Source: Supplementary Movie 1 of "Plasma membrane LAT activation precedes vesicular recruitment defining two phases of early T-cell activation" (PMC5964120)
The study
The authors use several live and electron microscopy methods to ask how two pools of the signalling adapter LAT, one at the plasma membrane and one in intracellular vesicles, behave when a T cell is activated through its receptor.

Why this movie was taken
A Jurkat T cell expressing LAT-RFP and GFP-VAMP7 is dropped onto a coverslip coated with antibody that stimulates the T-cell receptor, and filmed from early contact. VAMP7 is a vesicle protein that partially colocalizes with intracellular LAT. No inhibitor is mentioned. Imaging is TIRF, which shows only signal within about 100-200 nm of the coverslip-facing surface. Panels: top left, merge ("All"; LAT red, VAMP7 green); top right, VAMP7 alone in grey ("VAMP-green"); bottom left, LAT alone in grey ("LAT-RFP"); bottom right holds no cell image. Scale bar 2 µm. The printed clock, apparently minutes:seconds, runs from 00:00.6 to 14:39.7.

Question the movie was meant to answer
How do the LAT and VAMP7 signals at the contact surface change over time, and how are they related in time and position?

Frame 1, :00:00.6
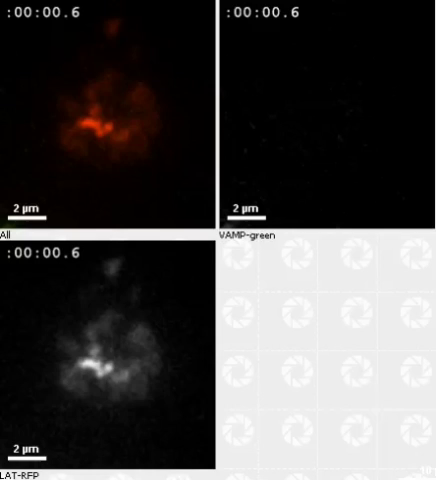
The Jurkat cell has just begun to touch the activating coverslip, and the LAT it brings is already at the contact while VAMP7 is not detectable there. LAT is a membrane-anchored adapter: when the T-cell receptor is engaged, ZAP-70 phosphorylates its tyrosines, and the phosphosites gather Grb2, Gads–SLP-76 and PLCγ1 to drive calcium, Ras and actin signalling. Some LAT sits in the plasma membrane and some in vesicles. VAMP7 is a vesicle SNARE that helps membranes fuse, so GFP-VAMP7 reports when that vesicle compartment comes within about 100–200 nm of the surface. The experiment asks which pool supplies LAT to the contact, and when.

At this moment LAT-RFP marks an uneven footprint about 5 µm across, with a separate small patch beyond it, as expected if a ruffled cell lands first on its membrane folds and protrusions. A ridge nearly 2 µm long is the brightest part; it may be membrane pressed closest to the glass, a fold, or LAT already concentrating, and one frame cannot separate these. Because VAMP7 shows only background, this first LAT is most simply plasma-membrane LAT, with the vesicles probably still deeper in the cell, although VAMP7-negative vesicles cannot be excluded.

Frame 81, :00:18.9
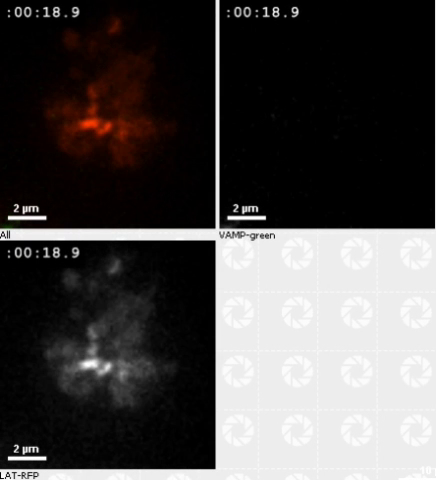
The Jurkat cell is starting to spread by pushing out separate lobes of membrane, and LAT appears in each new area of contact. Over 18 s the LAT footprint grows from about 5 to nearly 7 µm at its widest, while part of its originally rounded flank withdraws or lifts off the glass. A second isolated patch appears beyond the main contact, beside the first. This piecemeal probing fits protrusions driven by actin polymerization, probably strengthened by early receptor signalling, though actin is not labelled.

The brightest LAT ridge stays almost fixed while the edges around it reshape, and a short chain of LAT spots beside it becomes more distinct. This makes a passing ruffle less likely and favours an anchored contact or stable LAT assembly, but a persistent fold remains possible. VAMP7 is still at background, so the contact gains LAT-bearing area without detectable VAMP7 vesicle arrival, most simply as existing plasma membrane flattens onto the glass.

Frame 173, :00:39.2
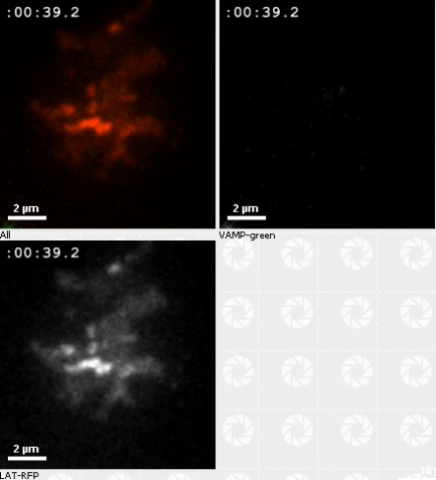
The Jurkat cell is reshaping its contact more than enlarging it: broad lobes narrow into branched arms while other arms extend, so the main LAT footprint stays about 7 µm wide. One side arm advances roughly 0.6 µm, and the brighter of the outlying patches sends a thin process at least 2 µm outward. These shapes suggest actin-driven filopodia and narrow lamellipodia, with the membrane between them lifting or retracting.

LAT becomes more concentrated along the persistent ridge, which lengthens at one end from about 1.8 to 2.5 µm, and a new spot brightens steadily in the neighbouring side arm. Local LAT assembly around triggered receptors would explain this, but so would tighter or folded membrane contact, because no independent membrane marker is shown.

VAMP7 shows only faint specks, recurring over the dimmer central LAT area rather than the ridge. Each is close to noise, yet together they are several times denser inside the footprint than outside it. Some VAMP7 therefore probably reaches the evanescent field already, as first vesicles or as dim light from a deeper pool. LAT is concentrating without any distinct VAMP7 focus.

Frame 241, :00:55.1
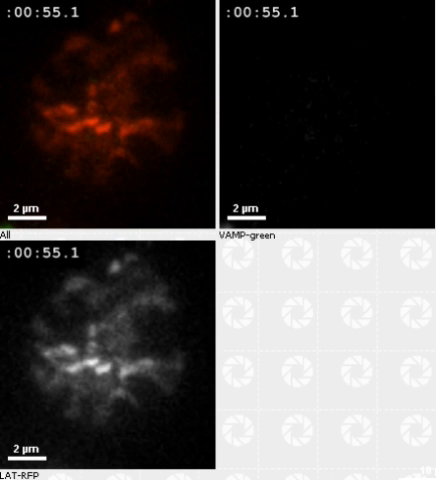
The Jurkat cell is shifting from separate arms toward a rounder spread contact, landing membrane around its edge before the areas behind it are close to the glass. The arm opposite the persistent side arm advances about 1 µm and fans out, taking the main LAT footprint to about 8 µm wide, and the joined contact area grows from about 24 to 41 µm². Small LAT patches appear along the opposite margin and enlarge, while the outlying patches broaden into a broken rim. The thin process beyond them mostly withdraws or lifts. This fits a change from filopodial probing to lamellipodial spreading, probably driven by branched actin.

LAT is also becoming concentrated at more sites: the advancing arm's base brightens into a second ridge, and the side-arm spot lengthens. The original ridge stays put but dims slightly, which could mean redistribution, loosening contact or bleaching.

VAMP7 is still dim, but its specks are now frequent beneath the cell and almost absent outside it. One faint focus holds for about 6 s from 0:46 at the ridge's end near the side arm, where LAT was already bright. This strengthens the idea that vesicles are starting to near the surface, though none is resolved. LAT-bearing contact still expands well ahead of any clear VAMP7 recruitment.

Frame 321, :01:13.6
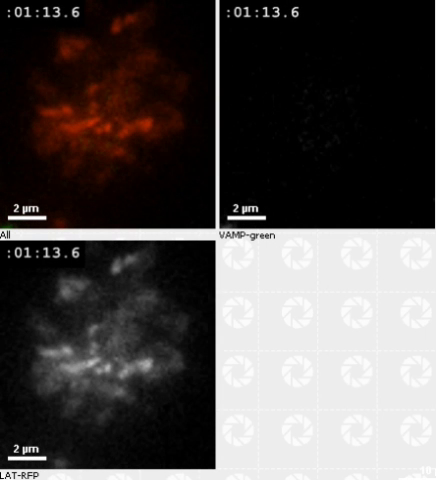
The Jurkat cell is now filling in its contact rather than widening it. The main footprint stays about 8 µm across, but LAT spreads into the gaps between arms, most clearly alongside the original ridge and in the fan at the opposite side. Faint LAT also appears along the margin beyond that fan. Probably the lamellipodium is flattening onto the glass, bringing membrane between the first footholds within TIRF range.

LAT is becoming more evenly distributed. The original ridge dims and one end breaks into small spots, while the second ridge brightens toward its outer end. Because one site gains as another fades, bleaching alone cannot explain this. A fold may be flattening, or LAT assemblies may be breaking up and forming nearer the advancing edge. Of the outlying patches, one grows denser and another lengthens into a streak.

VAMP7 specks still change position, but they gather beneath the cell's centre at well over one and a half times their earlier density and stay nearly absent outside the cell. This supports a vesicle pool approaching the glass, though dim fluorescence from deeper in the cell would look similar, and no distinct vesicle is resolved.

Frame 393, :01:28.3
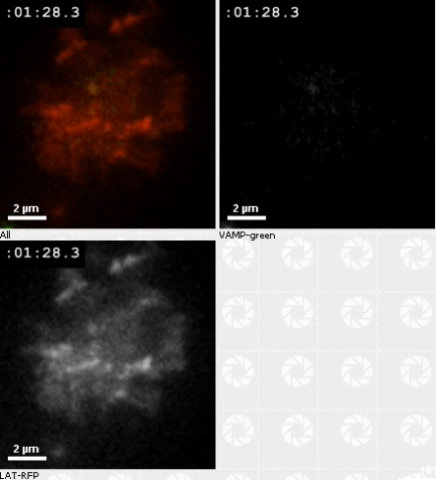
The Jurkat cell is now bringing its first distinct VAMP7 focus close to the contact, after more than a minute in which LAT-bearing spreading was accompanied only by faint specks. This focus, about 0.5 µm across, appears near 1:22 beneath the inner part of the cell, on the side facing the outlying patches, and stays in place for at least 6 s. Its brightness and persistence set it apart from the specks and suggest a tethered vesicle or small cluster. Microtubule transport could have carried it there, or the settling cell may have lowered it into TIRF range. It neither flashes nor spreads in images about 2 s apart, so fusion is not shown.

A small LAT spot already lay at this site before VAMP7 appeared and does not clearly brighten, so overlap alone does not show LAT delivery.

Meanwhile the plasma membrane keeps flattening: LAT fills the central gaps and the fan's margin becomes broad and continuous, while the original ridge fades into this more even LAT. One outlying patch condenses into a streak, perhaps a fold or retracting edge.

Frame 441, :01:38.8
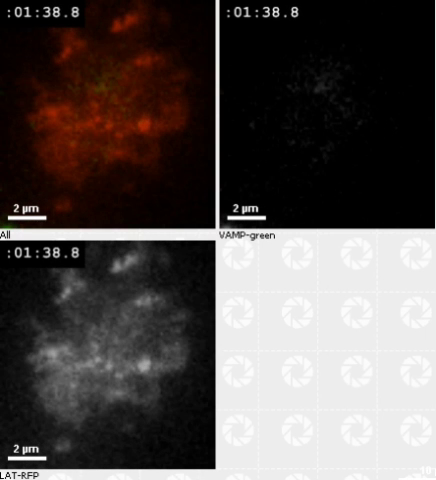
The Jurkat cell now holds a loose VAMP7-positive zone near the glass beneath its inner region, on the side facing the outlying patches. The earlier focus stays put until 1:30, is lost at 1:32, and VAMP7 returns within about 0.3 µm of it from 1:36. Specks gather around it over about 1.5-2 µm, and a brighter focus appears briefly at 1:34 roughly 0.7 µm away. A preferred site with vesicles, or one cluster, moving in and out of TIRF range around a deeper pool fits this. None shows a convincing fusion flash.

LAT does not concentrate beneath this zone, and its small spot there fades into the surrounding signal. LAT instead remains strongest elsewhere: the second ridge shortens into a compact spot about 0.6 µm across, while the original ridge breaks into a row of smaller spots. Contraction of a fold or consolidation of a LAT assembly could each explain this. The footprint widens only slightly, to about 8.5 µm, as the side arm's tip withdraws, but its area grows by about a tenth as dim LAT fills the gap toward the outlying patches, so membrane is still settling.

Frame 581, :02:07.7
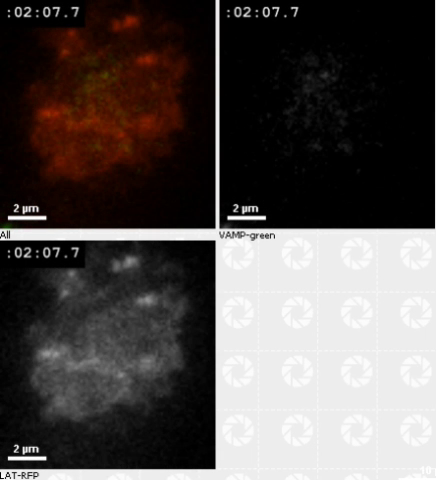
The Jurkat cell is consolidating its spread contact while its VAMP7 compartment approaches the glass over a larger area. VAMP7 specks already scatter more widely by 1:43, and despite a brief dip near 1:53 they now form a loose zone about 5 µm long, from the earlier inner site across the cell's centre. Vesicles may be dispersing along microtubules, or the cell body may be settling and lowering a deeper pool into TIRF range. No fusion flash is evident. The bright VAMP7 spot seen once at 1:47 lies outside the LAT footprint, so it is probably a passing particle.

LAT becomes more uniform as the compact spot spreads and dims and the central row fades into a faint line. This weakens stable assembly there and favours flattening folds or dispersing clusters, with some bleaching possible. The side-arm streak persists. The footprint stays near 8.5 µm wide and about 55 µm² in area, but its margin smooths, and a small detached patch disappears after 1:53. VAMP7 now overlaps LAT broadly, without a matching LAT increase that would indicate delivery.

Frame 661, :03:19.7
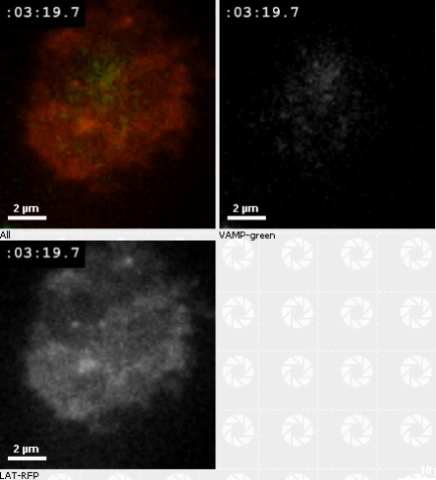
The Jurkat cell is still enlarging its contact, now mainly by joining what it already touches, while VAMP7 vesicles become denser beneath its inner region. Dim LAT links the main footprint to the broadened outlying patches, so the contact grows from about 55 to 64 µm², near 9 µm wide, and approaches a rounded disc. The side-arm streak merges into a band by 2:23, then fades, which fits folds flattening.

LAT also becomes concentrated anew: near the former ridge, a patch persists from about 2:47 and grows brighter and more compact by 3:19, suggesting local assembly, though tighter membrane contact could contribute. A separate compact LAT spot peaks near 2:55 in the dim gap, then weakens.

VAMP7 holds one focus from 2:47 to 3:11, brightest at 2:55-3:03, within about 0.2 µm of its first focus and 1.3 µm from that LAT spot. Two more show briefly. Return to one inner site suggests repeated tethering or a deeper cluster there. LAT beneath the densest VAMP7 only matches the contact's average, so these LAT gains show no clear link to vesicle delivery. Images are now 8 s apart, so a short fusion flash would be missed.

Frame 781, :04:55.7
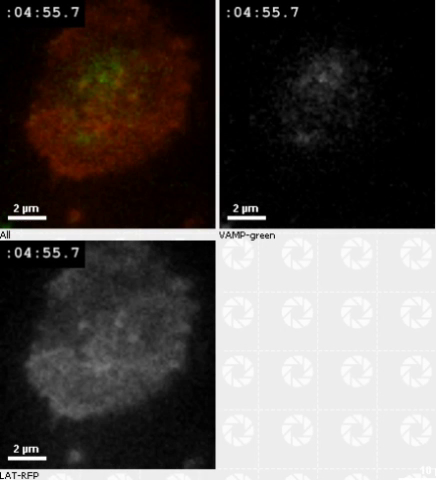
The Jurkat cell has reached its widest contact and keeps its VAMP7 vesicles close to it, where some now coincide with small LAT spots. The contact stays near 64 µm² and 9 µm wide until about 4:07, then begins to shrink slightly as its margin smooths. The main VAMP7 zone stays beneath the inner region. A focus at 3:35-3:43, within 0.5 µm of the earlier inner focus, lies on or beside a weak LAT spot, and a short VAMP7 streak at 4:07 overlaps a clearer one. These are the first suggestive matches, fitting vesicles that carry both proteins, although chance overlap is possible and images 8 s apart would miss a fusion flash. By 4:55 several LAT spots flank this zone.

A second VAMP7 site beneath the broad side lobe flickers from about 3:43, brightens at 4:31 and remains, more weakly, at 4:55. It lies over 3 µm from the main zone, so vesicles probably reach or tether at separate sites; LAT does not brighten beneath it.

The LAT patch I read as local assembly breaks into smaller spots by 3:35, but spots return there at 4:07-4:23, so LAT assembles or contacts tighten intermittently at that site. Overall LAT becomes more even and slightly dimmer, consistent with dispersal plus bleaching.

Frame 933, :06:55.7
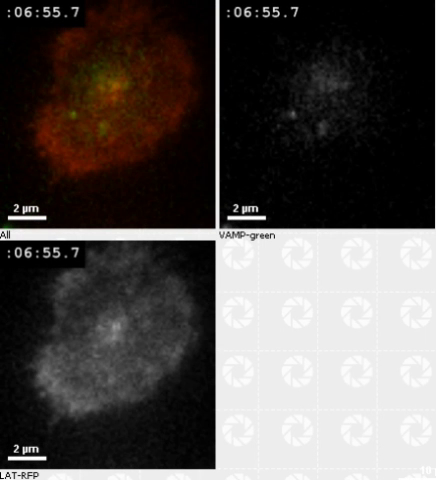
The Jurkat cell is now gathering LAT where its main VAMP7 pool reaches the contact, the clearest spatial match so far. VAMP7 sharpens into a focus in the inner zone by 5:35, over a weak LAT streak. LAT is distinct there by 6:07, fluctuates, and by 6:55 forms a patch about 1 µm across, roughly 1.7 times as bright as its surroundings and overlapping diffuse VAMP7. This order fits vesicles arriving first and then supplying or retaining LAT, but images 8 s apart cannot show whether they fuse. LAT carried inward by actin flow, LAT still on docked vesicles, or tighter membrane contact could also explain it. Bleaching cannot explain a local gain.

VAMP7 fades from the site beneath the side lobe after about 5:35. Meanwhile a focus seen between the inner zone and the lobe near 5:51 creeps toward the lobe, about 0.9 µm by 6:55. At some 14 nm/s this is far slower than usual motor-driven runs along microtubules, so a vesicle or cluster is probably drifting with the cortex or cell body. It and a second focus have no matching LAT patch at 6:55.

The side lobe's outer edge draws in about 0.5 µm and a small outlying LAT patch disappears; the contact has eased from about 62 to 58 µm², so spreading has given way to mild retraction.

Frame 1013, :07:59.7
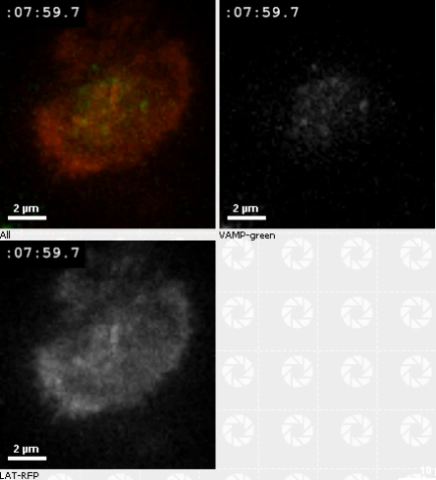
The Jurkat cell is losing close contact on the side facing the outlying patches, while its VAMP7 pool stays beneath the remaining footprint. LAT fades from the area joining the main contact to those patches, deepening a notch beside the side lobe, and the contact shrinks from about 58 to 47 µm². Here membrane is probably retracting or lifting, since LAT in the remaining footprint hardly dims. The VAMP7 zone shifts about 1 µm away from this flank, perhaps carried with the cell body or centrosome.

VAMP7 resolves into several foci by 7:35, then becomes more diffuse. The focus creeping toward the side lobe keeps the same slow pace, gaining another 0.6 µm or so by 7:43, in step with the whole zone, which favours bulk movement over vesicle transport. Another focus recurs at nearly the same site from 7:19 to 7:59, about 1.7 µm from the central LAT patch, suggesting a tethered vesicle, yet LAT does not build up there.

The LAT patch narrows after 7:35 into a streak about 1.3 µm long without a matching VAMP7 focus. This weakens simple local delivery and makes a fold or actin-aligned assembly plausible. More broadly, LAT is still about a quarter brighter beneath the VAMP7 zone than elsewhere, and one small spot possibly matches VAMP7, so vesicular LAT may still contribute.

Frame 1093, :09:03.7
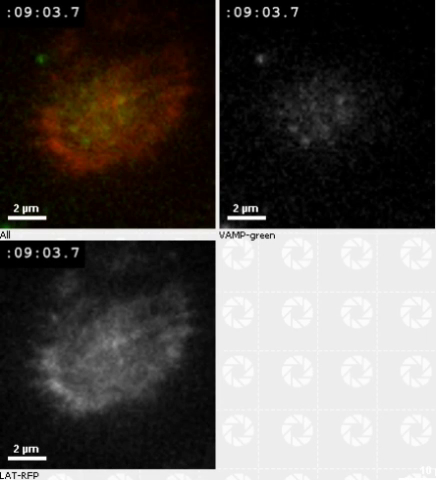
The Jurkat cell is contracting its contact, from about 47 to 40 µm², over a VAMP7 pool that becomes more prominent beneath the centre. Beside the broad side lobe both proteins briefly coincide: the small match noted there sharpens by 8:07 into a compact LAT spot overlapping VAMP7, fitting a vesicle that carries both. At 8:15 and 8:23 VAMP7 is brighter about 0.4 µm from the LAT spot, with another focus about 1.5 µm away; the LAT spot is gone by 8:31. The creeping focus has apparently reached this place and stopped. The foci fade by 8:39, then return near the same two places at 8:55, so these may be favoured docking sites or lasting clusters that bob in and out of range. LAT does not accumulate at them.

The central LAT streak broadens into a patch that overlaps diffuse VAMP7 and a weak focus, partly restoring their spatial link without showing delivery. Background rises in both channels after about 8:31, so part of the VAMP7 gain may come from deeper illumination or a focus change. The focus on the opposite side is gone by 8:15.

The cell's margin turns ragged, with short radial LAT streaks, while the outlying patches stay faint, suggesting filopodia or retraction fibres at a withdrawing edge. Bright VAMP7 spots outside the footprint are probably passing particles.

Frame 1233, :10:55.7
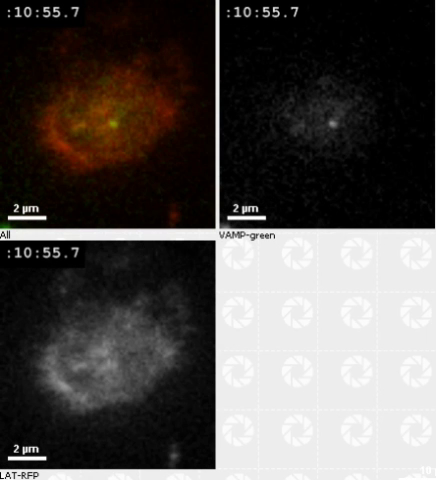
The Jurkat cell is contracting its contact and condensing LAT within it, while VAMP7 keeps marking a stable site beside the broad side lobe and the LAT-rich centre moves toward it. VAMP7 is present there, within about 0.3 µm, in nearly every image from 9:03 to 10:47, with a second focus about 1.6 µm away at 9:43 and 9:59. Such constancy fits one tethered VAMP7 structure at least as well as repeated vesicle docking.

LAT first sharpens into a central streak by 9:19, away from the VAMP7 focus, then breaks up. By 10:15 its richest area lies roughly 1 µm closer to the side lobe, and by 10:55 a short LAT streak overlaps weak VAMP7 at the docking site. A bright VAMP7 focus also appears at the edge of the inner LAT patch. LAT remains about a quarter to a third brighter beneath the VAMP7 zone than elsewhere. Vesicular supply could do this, but so could inward actin flow or membrane folding.

The flank opposite the side lobe fades and withdraws, narrowing the footprint from nearly 9 to 8 µm and from about 40 to 33 µm². Mean LAT rises by about a seventh without a gain in total LAT signal, so contraction gathering existing LAT could explain it. LAT also thins behind the side lobe's rim, perhaps where membrane lifts.

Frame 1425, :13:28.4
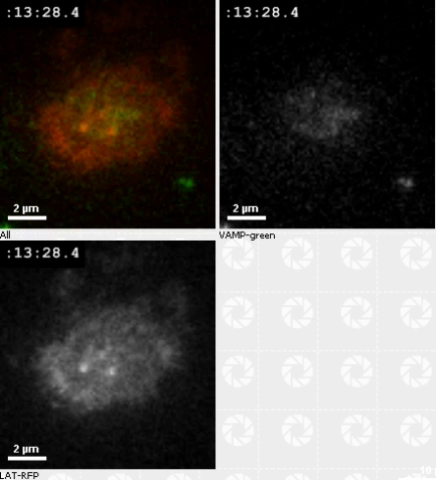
The Jurkat cell is now concentrating LAT into compact spots within its inner VAMP7 zone, close to sites that VAMP7 used earlier. The VAMP7 focus at the inner LAT patch is gone by 11:19. LAT changes from a central streak to a more even layer, then forms a spot beside the side lobe by 12:07. This LAT spot and the returning VAMP7 focus at the stable site strengthen together to 12:23, side by side about 0.5 µm apart, the closest timing match so far. LAT splits into two spots by 12:31; the one nearer the lobe is as bright again at 13:03, and its partner, about 1.5 µm away, returns by 13:11 within about 0.4 µm of the lost VAMP7 focus.

The shared timing fits vesicles supplying LAT to neighbouring membrane, or a VAMP7 compartment anchored beside a LAT cluster. However, VAMP7 at the lobe site brightens again at 12:47 without a comparable LAT gain, and another focus at 12:55-13:19 lacks matching LAT, so LAT clustering or membrane folding remains possible. Images 8 s apart would miss a fusion flash.

Contraction has paused, with the footprint near 8 µm wide and 33-34 µm². LAT partly fills the gap behind the side lobe's rim from about 11:35 as that rim breaks up, suggesting lifted membrane has settled again.

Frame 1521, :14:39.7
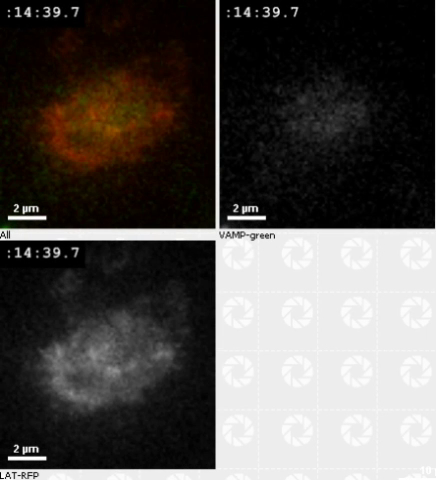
The Jurkat cell still brings VAMP7 close to its contact, and beside the broad side lobe it gives among the clearest LAT matches of the movie. A compact LAT spot and a VAMP7 focus overlap there at 14:15, 14:23 and 14:31, both shifting by about 0.3 µm; LAT is brightest at 14:23, and both fade by 14:39. Overlap, shared movement and shared loss fit a vesicle or cluster carrying both proteins. It may have fused and dispersed its cargo or moved back out of TIRF range; images 8 s apart cannot tell. In other activated Jurkat cells, LAT and VAMP7 spots have also been seen moving together [PMC7916135]. VAMP7 across the inner zone, clearest at 13:43, has no comparable LAT spot.

The two LAT spots I described as concentrating lose definition at 13:43, but a spot returns near the lobe site at 13:51 and a weaker one near the other from about 14:07, so the places last longer than any one spot. LAT also forms changing central streaks, while a LAT-poor gap reopens behind the side lobe's rim, clearest from about 14:15, probably membrane lifting again. The footprint stays near 8 µm wide. VAMP7 loses its distinct foci by the last image. Overall, LAT arrived before detectable VAMP7, whose later foci match LAT only intermittently.

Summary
T-cell receptor engagement leads to phosphorylation of LAT, which then assembles signalling complexes. LAT can come from the plasma membrane or from vesicles, some carrying the fusion SNARE VAMP7. In this Jurkat cell, LAT is at the contact from 0:00.6, most simply on plasma membrane already there. The cell spreads by lobes and thin processes, enlarging its LAT-bearing contact from about 19 µm² to 41 µm² by 0:55 and to a maximum near 64 µm², about 9 µm wide, at 3:19-4:07. Early LAT ridges give way to more even LAT. VAMP7 specks become denser beneath the cell from about 0:20, a distinct focus forms near 1:22, and a broader, changing zone lies beneath the inner contact by 2:07. From about 6:07, LAT repeatedly forms patches, streaks and spots within or near this zone. The contact shrinks mainly between about 7:11 and 10:55, to about 33 µm² and 8 µm wide, then nearly holds until 14:39. Actin and microtubules probably drive spreading and vesicle transport, but neither is labelled.

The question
The movie answers this partly. The order is clear: LAT is present at 0:00.6 and has spread by 1:13.6, while VAMP7 is only faint specks; VAMP7 is distinct from about 1:22 and broad by 3:19.7. A second cell in the same study shows Grb2 clusters more than a minute before VAMP7, and in a side view of a third the VAMP7 pool starts well above the contact and descends over the first minutes. The spatial link is broad rather than spot-for-spot. LAT beneath the VAMP7 zone only matches the contact's average until about 6:31, then stays roughly 1.2-1.4 times brighter than the rest. Individual matches are intermittent, the best at 6:55, 8:07 and 14:15-14:31, with side-by-side brightening at 12:23; overall, VAMP7 foci lie on LAT-bright points little more often than random points in the zone. This fits an early plasma-membrane pool followed by some vesicular LAT, as others report, with vesicular LAT later, central and transient [PMC12071625]. It does not prove delivery: images 2 s and later 8 s apart would miss most fusion flashes, total LAT does not rise late, and this is one cell without a membrane marker.

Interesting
First, one VAMP7 focus creeps about 1.5 µm toward the broad side lobe from 5:51 to 7:43, near 14 nm/s and finally in step with the whole zone. A focus then marks one place, with gaps, from 8:15 into the last minute. A persistent, anchored cluster now seems at least as likely as repeated docking. I am confident of the place, less of its identity through the gaps. Faster TIRF with labelled microtubules and VAMP7 carrying a lumenal pH sensor could separate docking, fusion and one bobbing cluster.

Second, early LAT ridges persist for tens of seconds, then fragment and fade as neighbouring membrane settles. They could be flattening folds or dispersing signalling assemblies. The change is clear, the cause uncertain. A membrane dye plus labelled Grb2 or ZAP-70, with and without kinase inhibition, would test this.

Third, LAT becomes enriched beneath VAMP7 between 6:31 and 6:55 and stays so while the contact contracts and the VAMP7 zone shifts about 1 µm. This could reflect vesicular supply, inward flow or contraction gathering existing LAT; I am unsure which. Photoconverting surface LAT, alongside a membrane marker and VAMP7 depletion, could distinguish them.

